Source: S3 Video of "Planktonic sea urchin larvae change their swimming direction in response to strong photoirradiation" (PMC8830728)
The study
The authors ask whether the cilia-driven swimming of planktonic sea urchin larvae responds to light, and which photoreceptors and neurons might be involved. They use cut larvae, gene knockdown and drugs.

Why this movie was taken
It is part of the basic description of the response in an individual larva, with no knockdown or drug mentioned. Species is not given in the caption; probably Hemicentrotus pulcherrimus. By the methods, a pluteus larva (4–5 days after fertilization) is stuck to a poly-L-lysine-coated slide in a drop of seawater. The small particles are added diatoms (Chaetoceros calcitrans), which show the water current made by the larva's cilia. There is no fluorescent marker. Filming starts under ambient room light (7.5–13 μmol m⁻² s⁻¹); the microscope lamp is then turned on as the strong light stimulus (1425 μmol m⁻² s⁻¹), so the image's colour and contrast change. Single panel; no clock or scale bar is visible in the two frames seen, and frame interval is not stated.

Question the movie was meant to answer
How do the particles in front of the larva move before and after the strong light is turned on, and does their movement change?

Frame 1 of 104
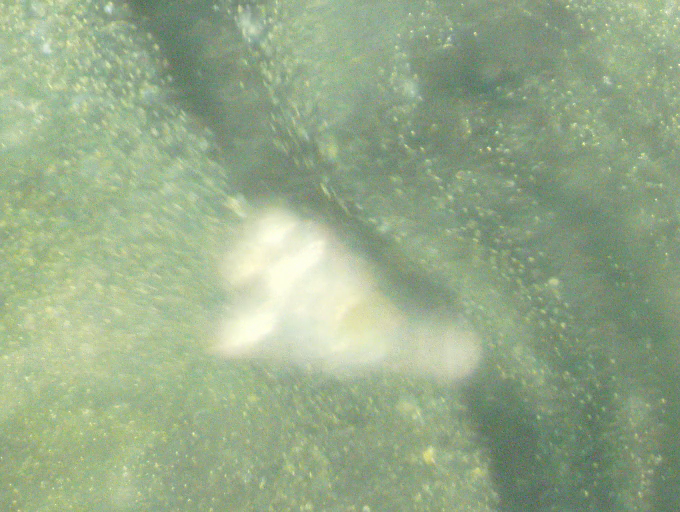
This is a pluteus larva whose ciliary band, a strip of ciliated epithelial cells looping along its arms and around the mouth, serves both swimming and feeding. Normally the coordinated beat pushes water back toward the posterior end, so a free pluteus travels arms first and draws algae toward its mouth. Here the body is glued down, so thrust that would move the larva drives water past it instead, and the diatoms report ciliary output. In sea urchin larvae, neurons run along the band and can alter the beat, including reversing it. The experiment asks whether strong light reaches this motor system through photoreceptors and slows, stops or redirects the current.

The larva appears to be in its baseline state under room light, with its broad arm-bearing end opposite a narrow posterior tip; the yellowish patch inside is probably the gut. Its cilia are probably beating: diatoms beside the arms and along one flank are drawn into short streaks parallel to the flow path, while many farther away remain points, as expected if water moves fastest near the band. Particle-poor lanes along that flank and beyond the posterior tip may be part of this flow pattern. A single frame cannot give the current's direction, so forward beating is still an assumption.

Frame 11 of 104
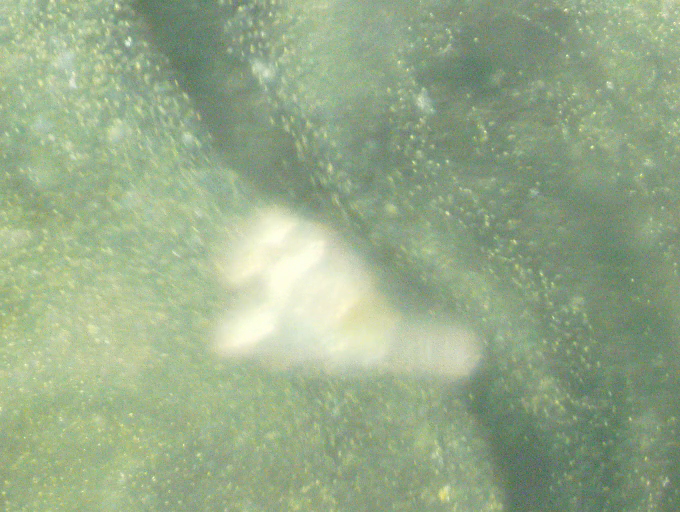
The larva keeps up a steady forward-beat current under room light, before the strong stimulus. The glued body stays in place while diatom clumps ahead of the arms move progressively toward it. Others pass along the flank toward the posterior, and a large particle beside the rear body moves farther back. This anterior-to-posterior flow supports the forward beating that was only assumed in the first note: the band's effective strokes probably push water rearward, which in a free larva would drive it arms first and also bring algae to the band.

Distant clumps advance slowly and evenly, whereas one beside an arm is lost from view within a few frames and its neighbours remain streaked, as expected if the pull is strongest near the cilia. A uniform drift of the drop could add to the movement but would not by itself explain that gradient. No pause or reversal appears, so this is the baseline for judging the light response.

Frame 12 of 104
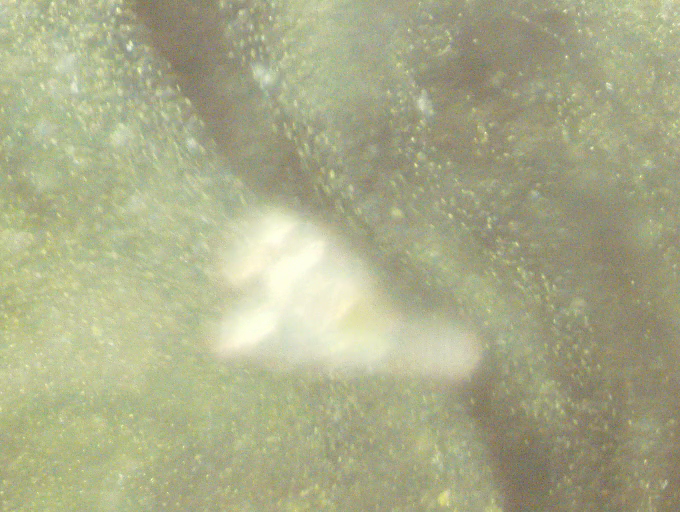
The larva still drives water rearward as the illumination changes across the whole field, probably the first sign of the strong lamp. Brightness rises only modestly, so the camera may be compensating, or adjusting its colour balance alone; the exact onset is uncertain.

Diatoms along the flank and beyond the posterior tip keep their arrangement and shift slightly farther rearward, while clumps ahead of the arms edge closer to it. The band cells therefore probably still make their forward effective strokes, with no stop or reversal yet. Water this viscous at the larva's scale carries little momentum, so a ciliary arrest should slow the diatoms almost at once.

If the light has arrived, a lag would be expected: photoreceptor cells must absorb it, neurons must pass the signal on, and the ciliated cells must change their beat. One interval of unknown length cannot show whether that pathway has been engaged.

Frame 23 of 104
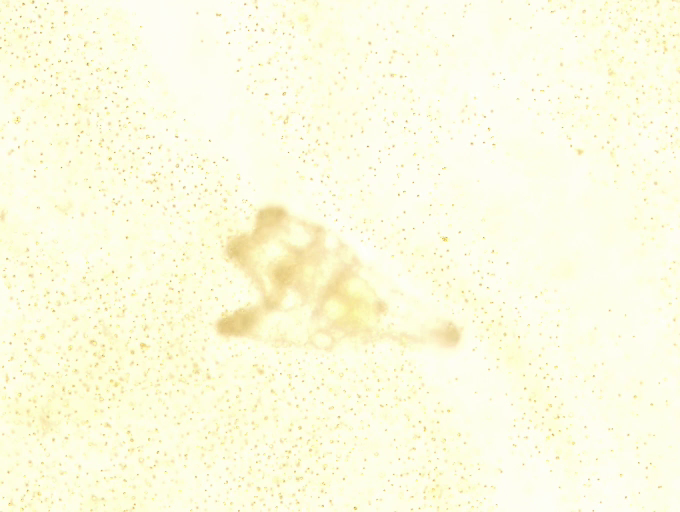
The strong lamp has come fully on within this interval, so the larva's photoreceptor cells should now be receiving the stimulus. The light first overwhelms the camera, hiding larva and diatoms completely for about ten frames, so what the ciliary band did in its first moments of strong light is unrecorded. The slight brightening in the previous note was the start of lamp onset.

Transmitted light reveals dense arm tips around the oral side and a yellowish chamber, probably the stomach, supporting the earlier reading of gut. The body has kept its position and outline, with no obvious arm folding or contraction, so any response probably lies in ciliary beating rather than whole-body movement.

Diatoms near the arms and flank are now sharp points instead of streaks. The cilia may have slowed or stopped, but the shorter exposure allowed by brighter light could equally remove streaks. The particle-poor lanes persist, though such a pattern could outlast its current for a while. Following diatoms from frame to frame is needed to tell continued forward beating from arrest or reversal.

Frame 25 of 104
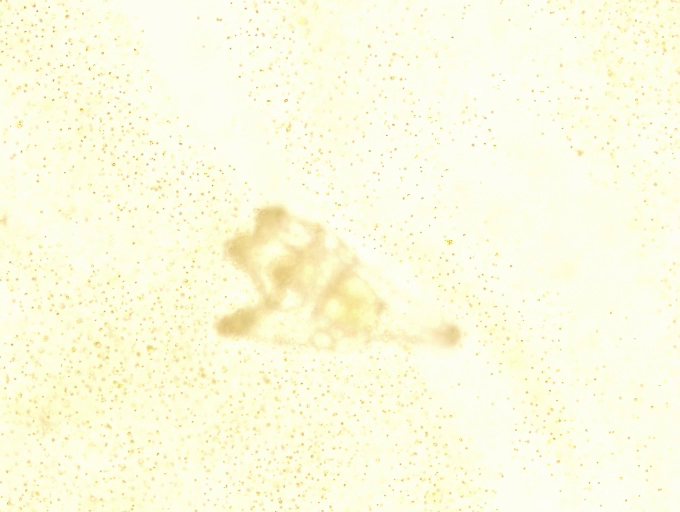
The larva is still drawing water toward its arms and driving it rearward under strong light, so the ciliary band has neither arrested nor reversed its current. Diatoms ahead of the arms advance toward the larva at each step, and the large particle beside the rear body continues posteriorly. A clump far off that flank barely moves, which argues against drift of the whole drop and for pumping by the cilia. The loss of streaks therefore did not mean arrest and probably came from shorter exposure.

Each step near the arms and flank is only about 60% of its size under room light. The cilia may have slowed, but a different camera timing or focal depth after lamp onset would give the same result, so this is not yet a clear response. If the larva responds to this light, the delay probably reflects the time needed for photoreceptors to signal through neurons to the band cells, or for those cells to change their beat, perhaps through calcium. None of these steps is visible here, and the body stays in place without clear contraction.

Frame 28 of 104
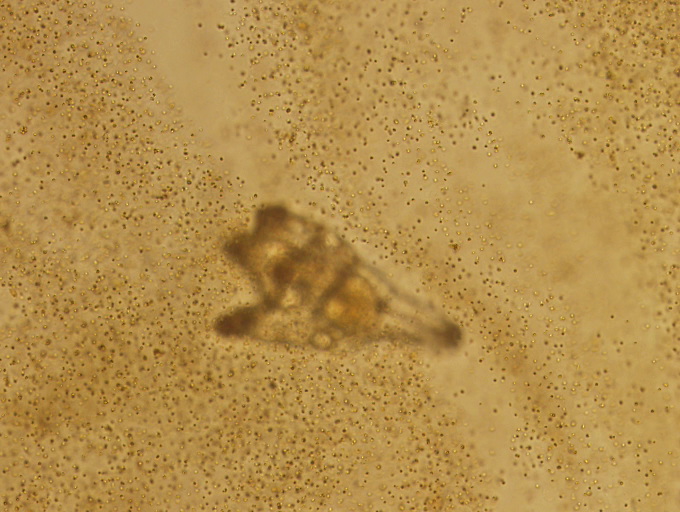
The larva's rearward current collapses at the end of this interval, the first clear ciliary response to the strong light. For two more steps the band still draws diatoms toward the arms and sends them posteriorly at an unchanged pace. In the last step the flow ahead of the arms and along the flank drops to a third or less of that, and beside the lower body it all but stops, with a slight turn toward the body.

The drop appears around the larva at once and is strongest near it, so the band cells have probably weakened their effective stroke together, as a signal spreading along the band would produce. Such signalling remains an inference. Camera exposure also changes between these last two frames, but identifiable diatoms and the motionless body can be matched across it, so the slowing is not a mismatch.

The body stays in place with its arms held as before. The darker arm tips and the apparent rise in diatom number probably reflect exposure recovering, not pigment-cell movement or newly gathered food. The recovered contrast shows thin struts converging on the posterior tip, probably the calcite body rods that stiffen the larva, and an amber chamber that fits the stomach.

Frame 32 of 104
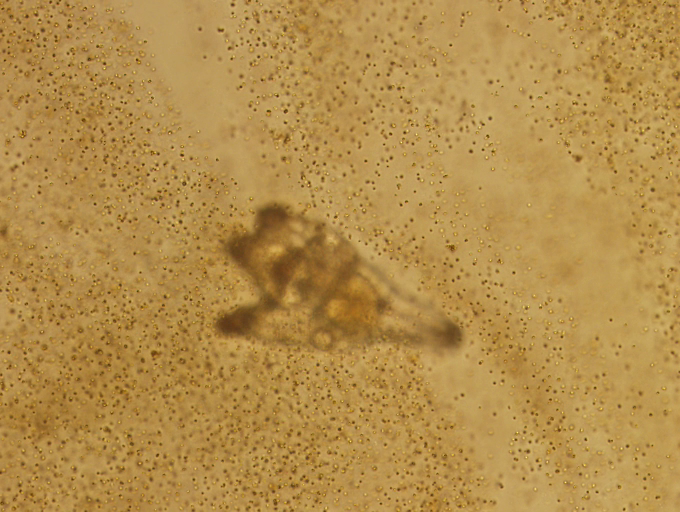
The larva's current has reversed: from the first step after the collapse, the ciliary band pushes water forward, away from its arms. Diatoms ahead of and beside the upper arms back off, those beside the lower body are drawn in toward it, and those along the flank move from rear to front, a little faster at each step. The large particle beside the rear body no longer moves posteriorly but creeps toward the arms.

Band cells have therefore probably turned their effective stroke around, since weakened or arrested beating could not drive water the other way. In echinoderm larvae, coordinated reversals come with action potentials and involve cholinergic and catecholaminergic signalling [PMC7017327]; photoreceptor input is plausible but not visible. The gap of about fifteen frames since lamp onset fits a signalling chain better than an instant physical disturbance.

The flow is still weak, and a slow shift common to distant diatoms is added to it. That shift does not account for the pattern, because diatoms near the body move fastest and in different directions around it. The body holds its position without obvious contraction.

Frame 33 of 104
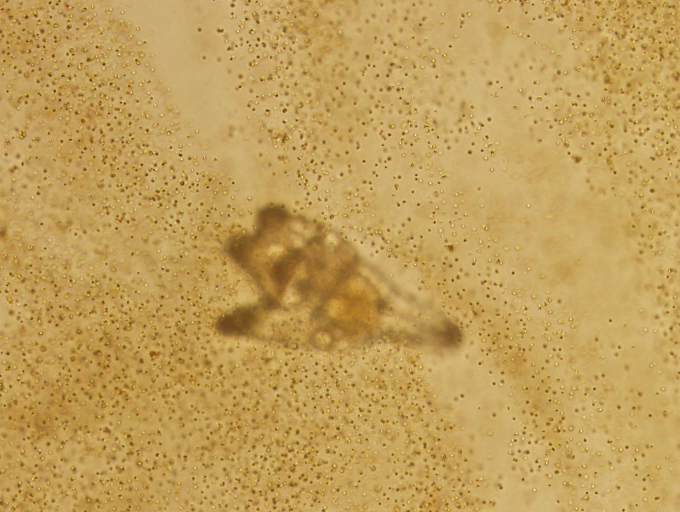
The larva keeps its current reversed through this single step, with water near the arms pushed forward, away from the body. Diatoms beside the upper arms and along the mid-flank shift toward and past the arms, and the clump ahead of the lower arm backs off slightly, while the large particle by the rear body and distant clumps hardly move. That contrast again sets ciliary pumping apart from drift of the drop and places the strongest flow beside the arms and flank.

Band cells there are therefore probably still delivering turned-around effective strokes, since simple arrest would leave the diatoms nearly still. In a free larva, this would tend to brake forward swimming or drive it backward. Individual cilia cannot be resolved, so the share of the band involved is unknown. Calcium entry under neural control remains plausible, but is not shown. The arms and body hold their posture, which fits altered beating without an obvious muscular contraction.

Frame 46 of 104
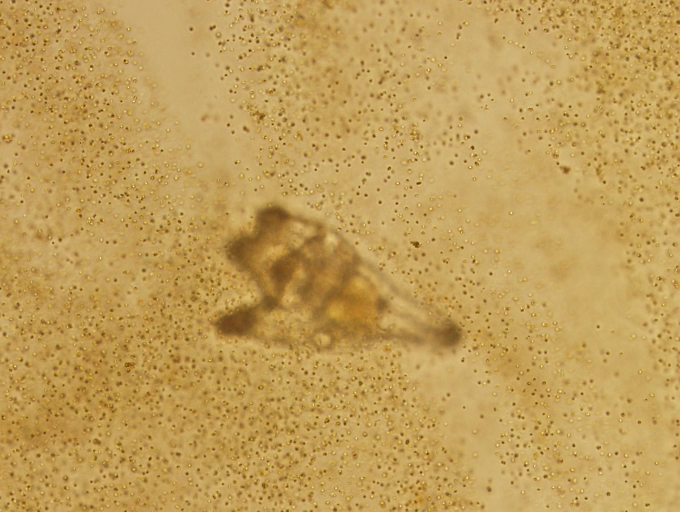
The larva sustains and strengthens its reversed current under strong light: diatoms along the flank and ahead of the arms move about a third faster than at the start of this interval. The large particle beside the rear body, earlier carried posteriorly, travels along the flank toward the arms, gaining speed as it goes. The clump ahead of the lower arm retreats outward, and another beyond the upper arms moves off in a diverging direction. Diatoms behind the posterior tip and off the flank meanwhile shift toward the body. Drift may contribute, but it would not make paths diverge ahead of the larva, converge behind it and run fastest alongside it.

Many band cells have therefore probably turned their effective stroke forward and kept it there, because arrest would not carry particles continuously. In a free larva this would tend to drive it backward. Such persistence would fit either a maintained signal for reversal or the loss of a signal for forward beating; in this group's work, intense light is reported to inhibit cholinergic neurons that support forward swimming [PMC10465340]. Neither is visible here. The unchanged posture again points to cilia rather than muscle.

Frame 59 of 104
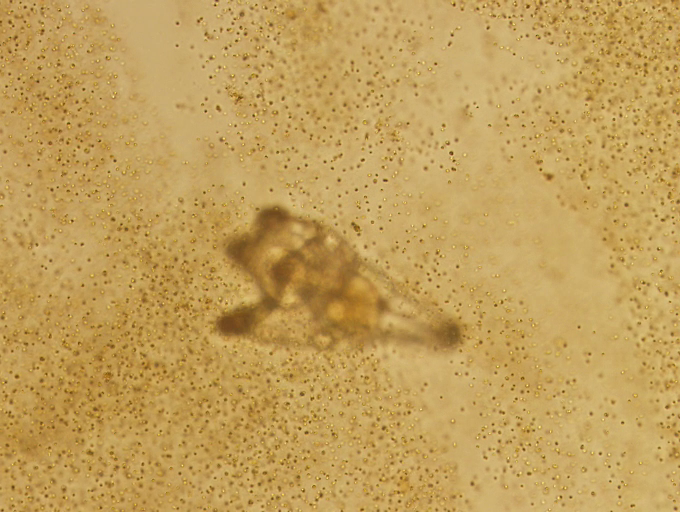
The larva holds its reversed current under continued strong light, with no sign yet of fading or return to forward beating. The large particle that had begun moving up the flank now reaches the level of the mid-body, still heading toward the arms. It covers two to three times the distance of clumps farther out: those ahead of the lower and upper arms keep retreating along separate paths, while one well off the rear flank is drawn slightly toward the body. This fall-off with distance again points to the ciliary band, not drift, as the pump.

Because water at this scale stops almost as soon as driving stops, the band cells must be delivering reversed strokes throughout. The response therefore looks like a maintained change of beat, longer than a brief startle, probably held by continuing photoreceptor or neuronal input; a slowly decaying calcium signal could also do it. While it lasts, a free larva would probably back away and bring less food to its mouth.

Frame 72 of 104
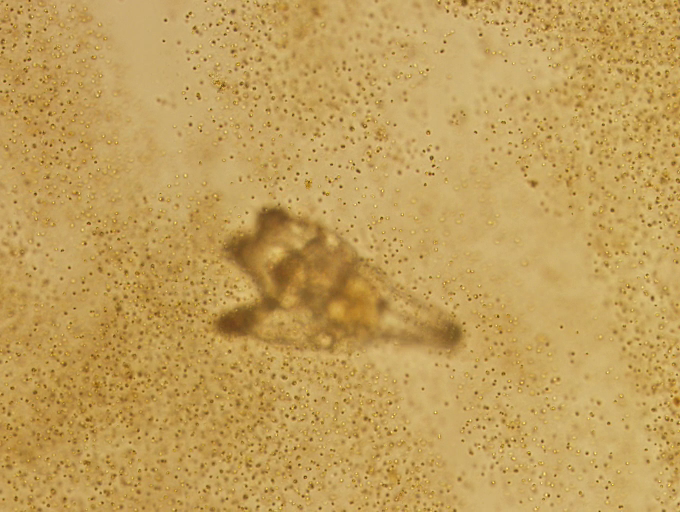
The larva keeps pumping water forward under continued strong light, but the reversed current begins to weaken. The large particle that had climbed the flank now passes the upper arms and curves outward, away from the body. It speeds up slightly beside the band, then slows as it leaves, which partly reflects its exit from the fastest flow. Water at fixed places also slows, however: by the end of the interval diatoms beside the flank and ahead of the arms move about a quarter to two-fifths more slowly than at the peak of the reversal. The band cells have therefore probably reduced their beat, or fewer of them are still reversed.

The particle's path suggests that band cells along the flank and around the arms contribute to an outward jet, although individual cilia remain unresolved. Distant diatoms share a general shift toward the arm side, so some drift may be added, but diatoms still draw inward behind the body and spread away ahead of it. In a free larva, this current would probably still drive it backward. No return to forward beating is visible; what sustains the reversal, and why it eases, remains unknown.

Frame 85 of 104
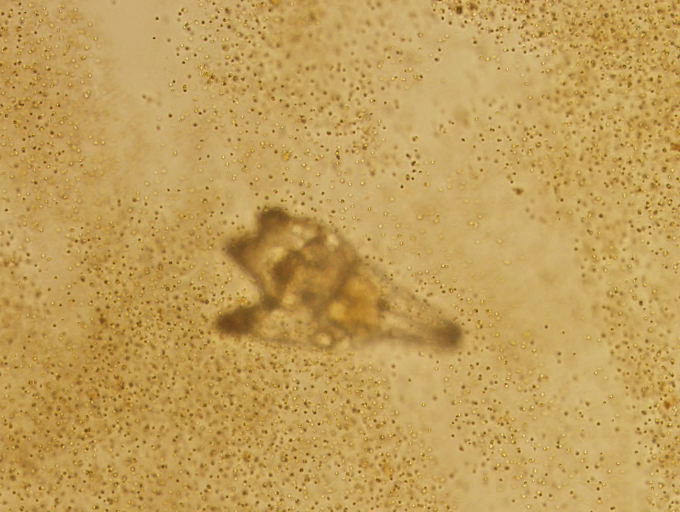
The larva keeps its reversed current running under strong light, more weakly than at its peak but with no return to forward beating. Water beside the flank and ahead of the arms now moves at roughly half to two-thirds of its fastest reversed speed. The large particle has left the upper arms and keeps moving outward along its curved path, covering about two and a half times the distance of the clump off the rear flank, which still drifts in toward the body.

On the oral side a loose cluster of small particles, probably diatoms, comes into view at the inner corner between the arms, near where the mouth lies, and is carried outward along the lower arm. Band cells around the oral field are therefore probably pushing water outward, clearing food rather than collecting it. The cluster may have been expelled from the mouth or only released from the oral field, or it may have risen into focus; its source is hidden by the body. The space behind it, between the arms, begins to empty of diatoms, though loss of focus could contribute. If reversal clears this space, a free larva would probably capture less food.

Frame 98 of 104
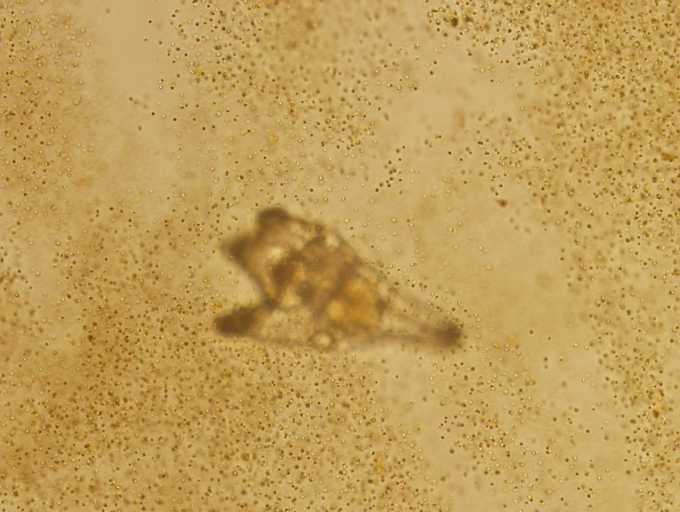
The larva still pushes water forward off its arms under strong light, so a weakened reversed beat has lasted nearly to the end of the recording. The clump ahead of the lower arm slips away slowly, mostly sideways, while the clump off the rear flank moves in toward the body at a steady pace. Any drift of the drop cannot explain both the diatoms closing in behind and the large particle moving away beyond the upper arms.

The current holds at about two-thirds of its strongest reversed output or a little less, without falling clearly further, so the band cells seem to have partly relaxed and then levelled off. The cluster that came out from between the arms travels on along the lower arm toward its tip, more slowly than when it appeared, and the space behind it stays sparse. Outward flow in the oral field therefore probably continues.

A partial decline while the light persists could be adaptation of photoreceptors or neurons, recovery of forward drive in part of the band, or fatigue of the ciliated cells. No return to dim light has tested whether the response depends on continued illumination.

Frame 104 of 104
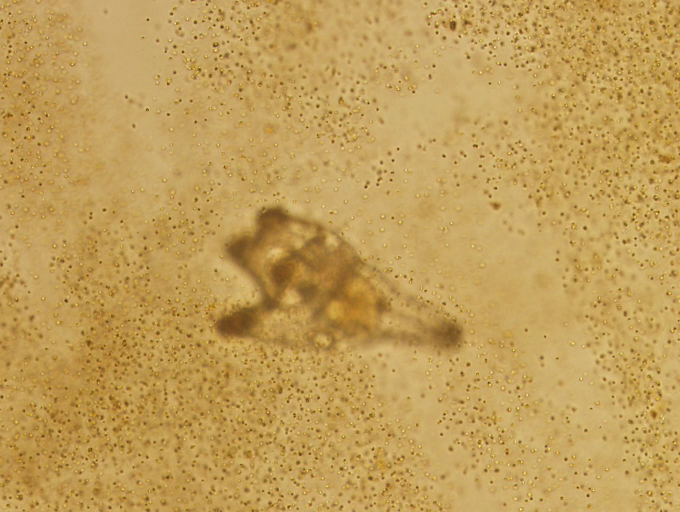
The larva ends the recording with its current still reversed but reduced to about half its strongest flow, so the band cells have partly relaxed without returning to forward beating while the strong light stays on. The clump off the rear flank still closes in on the body, a row of diatoms nearer the flank shifts toward the arms, and a particle beyond the upper arms moves outward. Ahead of the lower arm the outward retreat has nearly ceased. Diatoms far off the rear side hardly move, which again points to ciliary pumping. The cluster beside the lower arm creeps outward, and the space between the arms stays sparse.

The larva has thus gone from driving water rearward to pushing it forward, after a delay and without obvious contraction, and the reversed flow has then eased. Altered photoreceptor and neuronal drive, perhaps acting through ciliary calcium, would fit this, but neither is visible. One larva without a return to dim light cannot separate adaptation from slow recovery, or by itself exclude lamp heating or a spontaneous reversal.

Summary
The pluteus moves water with its ciliary band, whose beat neurons can alter, including by coordinated reversal, in echinoderm larvae [PMC7017327]. Glued down, the larva shows its ciliary output as diatom movement. Under room light (frames 1–11), the band drove water from the arms toward the posterior, as in normal forward swimming. The lamp came on at frames 12–13 and overwhelmed the camera until 22. From 23 to 27 the current still ran rearward, at about 60% of its earlier displacement per frame near the arms and flank. It collapsed between 27 and 28, was reversed from 28–29, and strengthened to a peak at about 40–53. A large particle beside the rear body travelled toward the arms, reached mid-body level by 59, and passed outward beyond the upper arms by 72. The reversed flow then weakened to about two-thirds of its peak by 72 and about half by 104, without turning forward again. The body held its posture, so changed ciliary beating, rather than muscle, probably caused the reversal. Photoreceptor, neuronal and calcium signals remain inferred. The frame interval is unknown, so times are frame numbers only.

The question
Yes, particle movement changes. Before strong light, diatoms ahead of the larva moved toward its arms, and this continued until frame 27. They then stopped and moved away from 28–29 to the end, fastest around 40–53. Some drift of the drop is added, but it cannot explain paths diverging ahead and converging behind. The movie answers the descriptive question clearly for this larva. It answers only partly whether light caused the change: there is one larva, one stimulus and no return to dim light. In the paper's companion movie, an Opsin2-knockdown larva filmed through the same lamp onset kept driving water rearward to the end. This argues against lamp heating or camera effects and supports a need for Opsin2, though it is again one larva. Other work places Opsin2 near the anterior neuroectoderm, regulating light-dependent swimming [PMC12630818].

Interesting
1. The band reversed about 15 frames after lamp onset, and the switch itself took only one or two frames. This could mean slow light integration or a multistep pathway ending in a rapid, coordinated change. I am confident of the delay in frames and of the abrupt switch, but not of the cause. Timed flashes of graded intensity with high-speed imaging of cilia would test this.

2. The reversal outlasted a brief startle but faded to about half. Intense light is reported to inhibit cholinergic neurons that support forward swimming [PMC10465340], so reversal may reflect lost forward drive and the fading its partial return; adaptation or fatigue could also explain it. I am fairly sure of the fading, but unsure why. Longer recording, switching the lamp off mid-response, and calcium imaging in band cells and neurons would separate these.

3. A loose cluster, probably diatoms, came out from the inner corner between the arms at frames 81–82 and moved outward along the lower arm, while that space became sparse. Reversal may suspend feeding or even expel food. I have moderate confidence in the outward movement and low confidence that it came from the mouth. Focusing on the mouth, ingestion counts and particle tracking in several planes would test this.

